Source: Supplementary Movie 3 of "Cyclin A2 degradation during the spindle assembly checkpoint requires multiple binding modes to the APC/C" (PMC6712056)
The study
The authors ask how the cell-cycle protein cyclin A2 is recognised by the ubiquitin ligase APC/C. They combine structures, test-tube assays and live imaging of human HEK293 FlpIn-TRex cells expressing normal or mutated cyclin A2 fused to eGFP.

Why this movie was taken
It shows the wild-type protein in unperturbed mitosis (no drug arrest), as the reference for two movies of mutants. Green is eGFP-cyclin A2, induced with low-dose doxycycline to about the endogenous level; magenta is DNA (SiR-DNA); grey is bright field, showing cell outlines. Cells were synchronised with thymidine, then released before imaging. Confocal microscope, 40x water lens, two z planes set 5 µm apart. Single merged panel, 23 frames. The printed clock (hh:mm) runs from -00:15 to 00:51, so about 3 min per frame. Time zero is probably nuclear envelope breakdown, but the movie description does not say so. No scale bar.

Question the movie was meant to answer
How do the level and location of eGFP-cyclin A2 behave over time, in relation to what the DNA and the cell are doing?

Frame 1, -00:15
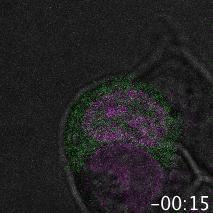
Cyclin A2 activates CDK2 and CDK1, first for DNA replication and then for entry into mitosis. In other human cells it is only nuclear during S phase and both nuclear and cytoplasmic from the S/G2 border, where the cytoplasmic pool helps switch on Plk1 (PMC7812317). Its destruction normally starts soon after nuclear envelope breakdown: APC/C bound to its co-activator Cdc20 tags it with ubiquitin for the proteasome, even while the spindle checkpoint still protects cyclin B1 and securin. This cell carries the wild-type eGFP fusion, so its brightness reports the balance of synthesis and destruction, and the DNA tells us which mitotic step each level belongs to.

The cell is now probably in late G2 or early prophase. Its chromatin has gathered into coarse patches, some along the nuclear rim, suggesting that condensation is beginning, yet it still fills a rounded territory with a clear border, so the envelope is probably intact. Cyclin A2 is plentiful in both compartments: its signal in the nucleus is roughly as strong as in the cytoplasm, over the chromatin as well as between the patches, although the DNA label masks it in the overlay. The two-compartment pattern is the one expected of a G2 cell. The adjoining cell makes a useful contrast: its nucleus has smoother, dimmer DNA and almost no cyclin A2, as expected of an earlier interphase stage, although poor induction of the transgene could also explain it.

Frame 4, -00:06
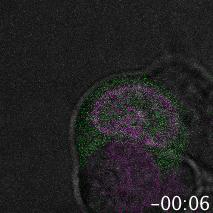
The cell is advancing through prophase with its cyclin A2 intact. Its chromatin now lies mostly in a band along the nuclear rim, with some clumps crossing the middle, and the pockets between have become clearer. This is what condensing chromosomes do in other human prophase cells, where many stay against the envelope as the interior empties, although a small turn of the nucleus through the focal plane could add to the effect. The smooth, closed border suggests that the envelope still holds, which fits time zero being its breakdown.

Cyclin A2 fills the whole nucleus, over chromatin and in the emptied pockets alike, and is brighter there than in the cytoplasm along the cell's free side. Both compartments therefore probably have the kinase partner needed to drive condensation and mitotic entry. Its overall level has not fallen since -00:15, so destruction has not visibly begun. In other cells, Emi1 restrains APC/C until about this stage, and CDK1 phosphorylation then helps Cdc20 activate it. The neighbouring nucleus remains smooth and nearly free of cyclin A2.

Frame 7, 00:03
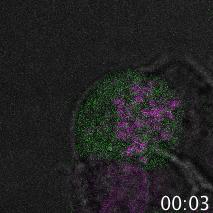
The cell has crossed nuclear envelope breakdown into prometaphase, and its nuclear cyclin A2 has spilled into the cytoplasm. The chromatin rim was still closed at -00:03, had broken up by 00:00, and is now replaced by compact chromosome clumps with no nuclear border. This supports reading time zero as envelope breakdown. In other cells CDK1 and Plk1 drive this step by phosphorylating pore proteins and lamins.

Cyclin A2 was brightest over the nucleus at -00:03 and still about twice as bright around the chromosomes as in the surrounding cytoplasm at 00:00. By 00:03 the chromosome region has dimmed while the cytoplasm has brightened, leaving one nearly even pool that also covers the chromosomes. Matching loss and gain suggest mixing of a freely diffusing protein once the barrier opened, rather than destruction, and the total signal in the cell has not fallen.

The chromosomes lie in a smaller area on one side of the cell, with chromosome-free cytoplasm opposite. Spindle microtubules have probably begun to capture and gather them, though they have not yet formed a plate. The cell is also rounding, as the cytoplasm that wrapped around the neighbour's nucleus pulls back to a flatter border.

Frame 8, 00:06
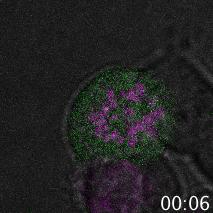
The prometaphase cell is reorganising its chromosomes around a growing spindle. The clumps that sat to one side at 00:03 are now near the cell's centre, with cytoplasm on all sides, and many form an irregular ring around a middle holding only a few clumps. In other human cells, early prometaphase chromosomes often form such a ring around the nascent spindle, exposing their kinetochores to dense microtubules. The same is probably happening here, with motors and microtubules moving the chromosomes, though spindle and kinetochores are unlabelled and a different optical slice of the chromosome mass could add to the change. No plate has formed, so many attachments are probably still incomplete and the spindle checkpoint active.

The cell has become rounder, probably through cortical actomyosin tension and internal pressure.

Cyclin A2 fills the cytoplasm and the gaps between chromosomes. It may be slightly dimmer, but within the noise, so substantial destruction is not yet evident six minutes after envelope breakdown.

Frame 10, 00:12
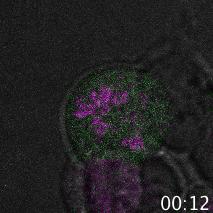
The cell has probably begun destroying cyclin A2 while still in prometaphase. The eGFP signal is slightly weaker at 00:09 and clearly weaker by 00:12, across the whole cytoplasm rather than in one place. The chromosomes remain as bright as before, so a general loss of signal is unlikely, and bleaching fits poorly with the nearly steady level earlier, though a focus change could contribute. The likely cause is APC/C-Cdc20. In other work, cyclin A2 escapes the spindle checkpoint because it competes with checkpoint proteins for Cdc20, and its Cks partner helps dock it on phosphorylated APC/C.

The chromosomes are still unaligned, so the checkpoint is probably active. Their ring opened into separate groups around a clearer centre at 00:09, then most in-focus chromosomes gathered near the cell's free edge, with one group left close to the neighbour. The spindle is probably turning or tilting as attachments are remade. In other cells, falling cyclin A2 helps stabilise kinetochore–microtubule attachments, which this timing would suit but does not test.

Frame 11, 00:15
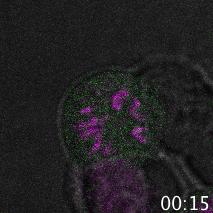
The cell keeps destroying cyclin A2 while its chromosomes are still unaligned. The eGFP signal is weaker than at 00:12 throughout the cytoplasm and inside the chromosome ring, with no obvious reserve left in either place. The chromosomes are at least as bright as before, so the loss is again specific to cyclin A2. A pool draining evenly suggests that APC/C-Cdc20 and proteasomes reach freely diffusing cyclin throughout the cell, though diffusion would also hide a local site of destruction.

The chromosomes again surround a clear centre, now as discrete, sharper groups, so the clustering near the free edge was transient or partly an optical-slice effect. One group beside the neighbour forms a V with its apex toward the centre, as expected if microtubules hold kinetochores inward while arms are pushed out. The spindle is probably being viewed partly end-on. With no plate visible, the checkpoint is probably still on, which supports checkpoint-resistant destruction.

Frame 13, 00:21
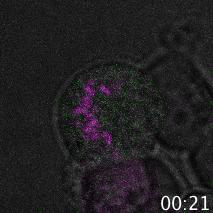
The cell is bringing its chromosomes together into a rough plate while it keeps destroying cyclin A2. At 00:18 an elongated chromosome band had formed toward the cell's free edge, with separate groups still across the clear centre. Those groups are now gone from that side, leaving one ragged, bent band. They have probably congressed, in other cells the work of kinetochore motors such as CENP-E and of microtubule turnover, although some may have left the optical slice. The uneven, off-centre band suggests late prometaphase rather than a settled metaphase plate.

Cyclin A2 faded at each step and now shows about a third of its early prometaphase brightness, while the chromosomes in the slice are as bright as before. Half of the signal was gone by roughly 00:15 to 00:18. Most of the visible pool has therefore been lost before alignment is complete and with no sister separation, though a faint haze remains throughout the cytoplasm. That order fits APC/C-Cdc20 acting despite a checkpoint that is probably still on, though neither is labelled. In other cells cyclin A-Cdk1 destabilises kinetochore-microtubule attachments (PMC5706962), so its fall may help attachments along the forming plate to stabilise.

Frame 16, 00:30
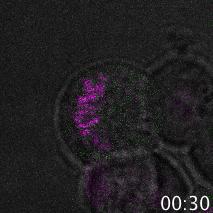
The cell is tightening its chromosomes into a metaphase-like plate, with cyclin A2 already nearly gone. The chromosome band thickened at 00:24, was still broad and ragged at 00:27, and by 00:30 is straighter, with several short bars lying across it. These are probably chromosomes turning their arms along the spindle axis as sister kinetochores attach to opposite poles, although movement during scanning could sharpen the striping. The forked end and the fainter tail curving toward the neighbour suggest that alignment is incomplete or the plate is tilted. Nearby nuclei also change in appearance, so a focus shift may contribute.

The remaining cyclin A2 haze is slightly weaker than at 00:21 and close to background, so most of the visible loss came before this ordering. The band has not split, meaning sister separation is not visible. Cohesion probably still holds while the checkpoint protects securin and cyclin B1, whose Cdk1 activity would maintain mitosis without much cyclin A2.

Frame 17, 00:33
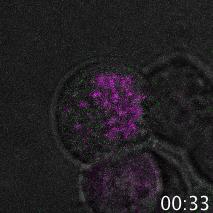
The cell has shifted its chromosomes across its interior, with no two separated sister sets visible. The narrow band near the free edge has gone. Most chromosomes now form a broad, patchy mass on the side facing the neighbours, with a few small clumps left behind. In other cells, dynein at the cortex pulls on astral microtubules and can swing the whole spindle within minutes, which would show a plate obliquely or partly face-on. Early anaphase seen obliquely, with the two sister sets overlapping, would also broaden the mass. The neighbouring nuclei also look different, so a change of optical slice probably contributes, and these readings cannot be separated here. The 00:30 band may therefore have been one slice through a tilted or incomplete plate.

Cyclin A2 stays near background, with no pool exposed in this new view. That supports cell-wide destruction over cyclin hidden out of focus. The loss clearly precedes any visible sister separation, as expected if APC/C-Cdc20 takes cyclin A2 before securin and cyclin B1.

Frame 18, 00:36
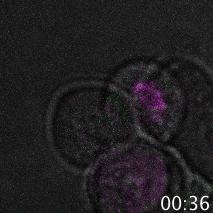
The cell has probably passed through anaphase and is now dividing. Its single round outline at 00:33 has become two rounded lobes meeting at a sharp border, one of them pushed in beside the neighbour. That lobe holds a compact chromosome bar roughly parallel to the border, as expected of one sister set pulled toward a pole. The other lobe shows only a faint DNA haze, so its set probably lies out of the slice on a tilted division axis; the second set is inferred, not seen.

In other cells, loss of securin and cyclin B1 frees separase to cut cohesin, and falling Cdk1 activity lets RhoA build the contractile ring. Since furrowing usually follows anaphase onset by several minutes, and the cleft is already deep, sister separation had probably begun by about 00:33, which favours early anaphase for the broad mass seen then.

Cyclin A2 remains near background in both lobes, with no visible recovery.

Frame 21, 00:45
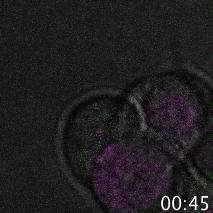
The dividing cell is probably leaving mitosis, with its chromatin beginning to decondense. The bright bar of 00:36 became a dimmer arch at 00:39, then faint patches on both sides of a sharp border at 00:42. By 00:45 a broader, smoother, dim DNA territory sits in the lobe beside the neighbours. In other cells, phosphatases reverse CDK1 phosphorylation as the envelope re-forms around each chromosome set. However, the abrupt changes suggest shifting slices or turning cells, so this could be another cell's nucleus or an out-of-focus daughter.

The partner lobe shows only a small DNA spot, so a second daughter nucleus is still unconfirmed. The patches flanking the border at 00:42 also make my assignment of the two daughters to the 00:36 lobes less secure.

Cyclin A2 shows no clear recovery, only weak speckle in the partner lobe. Because doxycycline probably keeps synthesis going, this suggests continued destruction, in other cells handed from APC/C-Cdc20 to APC/C-Cdh1.

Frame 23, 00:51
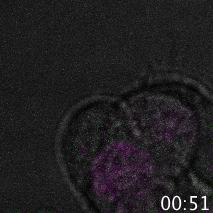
The two lobes remain divided at the end of the movie, consistent with daughters finishing mitosis and settling against each other. Their border is sharp until 00:48 and then fainter and broken, with the outer cleft still present. This could be membranes tilting or spreading as the daughters soften, and does not show the furrow reopening; abscission cannot be judged. The DNA in the lobe beside the neighbours grows dimmer and patchier. Decondensation might contribute, but the adjacent large nucleus also changes outline, so shifting slices are likely, and my decondensation reading stays weak. The second daughter nucleus is still unconfirmed.

Cyclin A2 stays at background with no nuclear recovery, as expected if APC/C-Cdh1 now keeps it low into G1, although a small remnant below the display's black level would not show. Over the whole movie, cyclin A2 leaves the nucleus at envelope breakdown without an overall loss, falls clearly by 00:12, is down to about a third by 00:21 and is near background by 00:30, about 6 minutes before division is visible. That order supports destruction from prometaphase, although APC/C and checkpoint activity were inferred, not measured.

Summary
Cyclin A2 supports mitotic entry through its kinase partners, and in other work APC/C-Cdc20 then destroys it early, ahead of cyclin B1 and securin. At -00:15 this cell held plentiful cyclin A2 in both nucleus and cytoplasm, over condensing chromatin as well as between its patches. The nuclear boundary broke down around 00:00, when the former nuclear area was still about twice as bright as the cytoplasm; by 00:03 the two had mixed into one nearly even pool with no overall loss. It remained abundant at 00:06, was clearly weaker by 00:12 while chromosomes were unaligned, and was down to about a third by 00:21 as they formed a rough band. The checkpoint was probably still on, which would fit checkpoint-resistant destruction, but neither it nor APC/C was measured. The band was straighter at 00:30, with cyclin A2 near background, then a broad chromosome mass appeared at 00:33, perhaps a turned plate or early anaphase. Two lobes were visible by 00:36. Cyclin A2 stayed at background to 00:51, while the second daughter nucleus was never confirmed.

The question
The movie answers partly: clearly for the order of cyclin A2 loss, less so for exact mitotic stages. Cyclin A2 is nuclear and cytoplasmic before envelope breakdown, with the nucleus the brighter compartment by -00:03, then spreads evenly through the cell, chromosomes included (00:03, 00:06). It declines everywhere from about 00:09, is halved between 00:15 and 00:18, and falls to about a third by 00:21, while the DNA is condensed and unaligned or only roughly aligned. It is near background by 00:30, before division is visible at 00:36, and does not recover. Focus shifts obscure anaphase onset. In the companion movie of the Δall mutant the signal stays level for more than an hour of mitosis, so bleaching is an unlikely cause here. One cell, shown with weak signal cut off at the black level, cannot give exact rates or prove APC/C dependence.

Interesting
First, a nuclear pool brighter than the cytoplasm mixed with it within about 3 minutes of envelope breakdown, before any visible loss. Destruction might need nuclear cyclin A2 to meet APC/C-Cdc20 in the opened cell, or the order may be coincidence. I am confident of the redistribution, not of a causal link. Cyclin A2 forced into the nucleus or the cytoplasm, imaged through envelope breakdown, would test it.

Second, visible loss lagged envelope breakdown by about 9 minutes; in the other wild-type cell (Supplementary Movie 1) it was already visible by about 00:06. APC/C-Cdc20 may need time to become phosphorylated, or early destruction may be hidden by noise and continued synthesis. My confidence is moderate. Faster, quantified imaging in many cells, with translation or proteasome inhibitors added, could separate these.

Third, the chromosome band gave way to a broad mass within 3 minutes (00:30 to 00:33), before one lobe pushed in beside neighbours. Crowding may reorient the spindle, but anaphase or slice shifts could explain it; confidence is low. Three-dimensional imaging of labelled spindles in isolated and crowded cells, with dynein perturbed, would help.

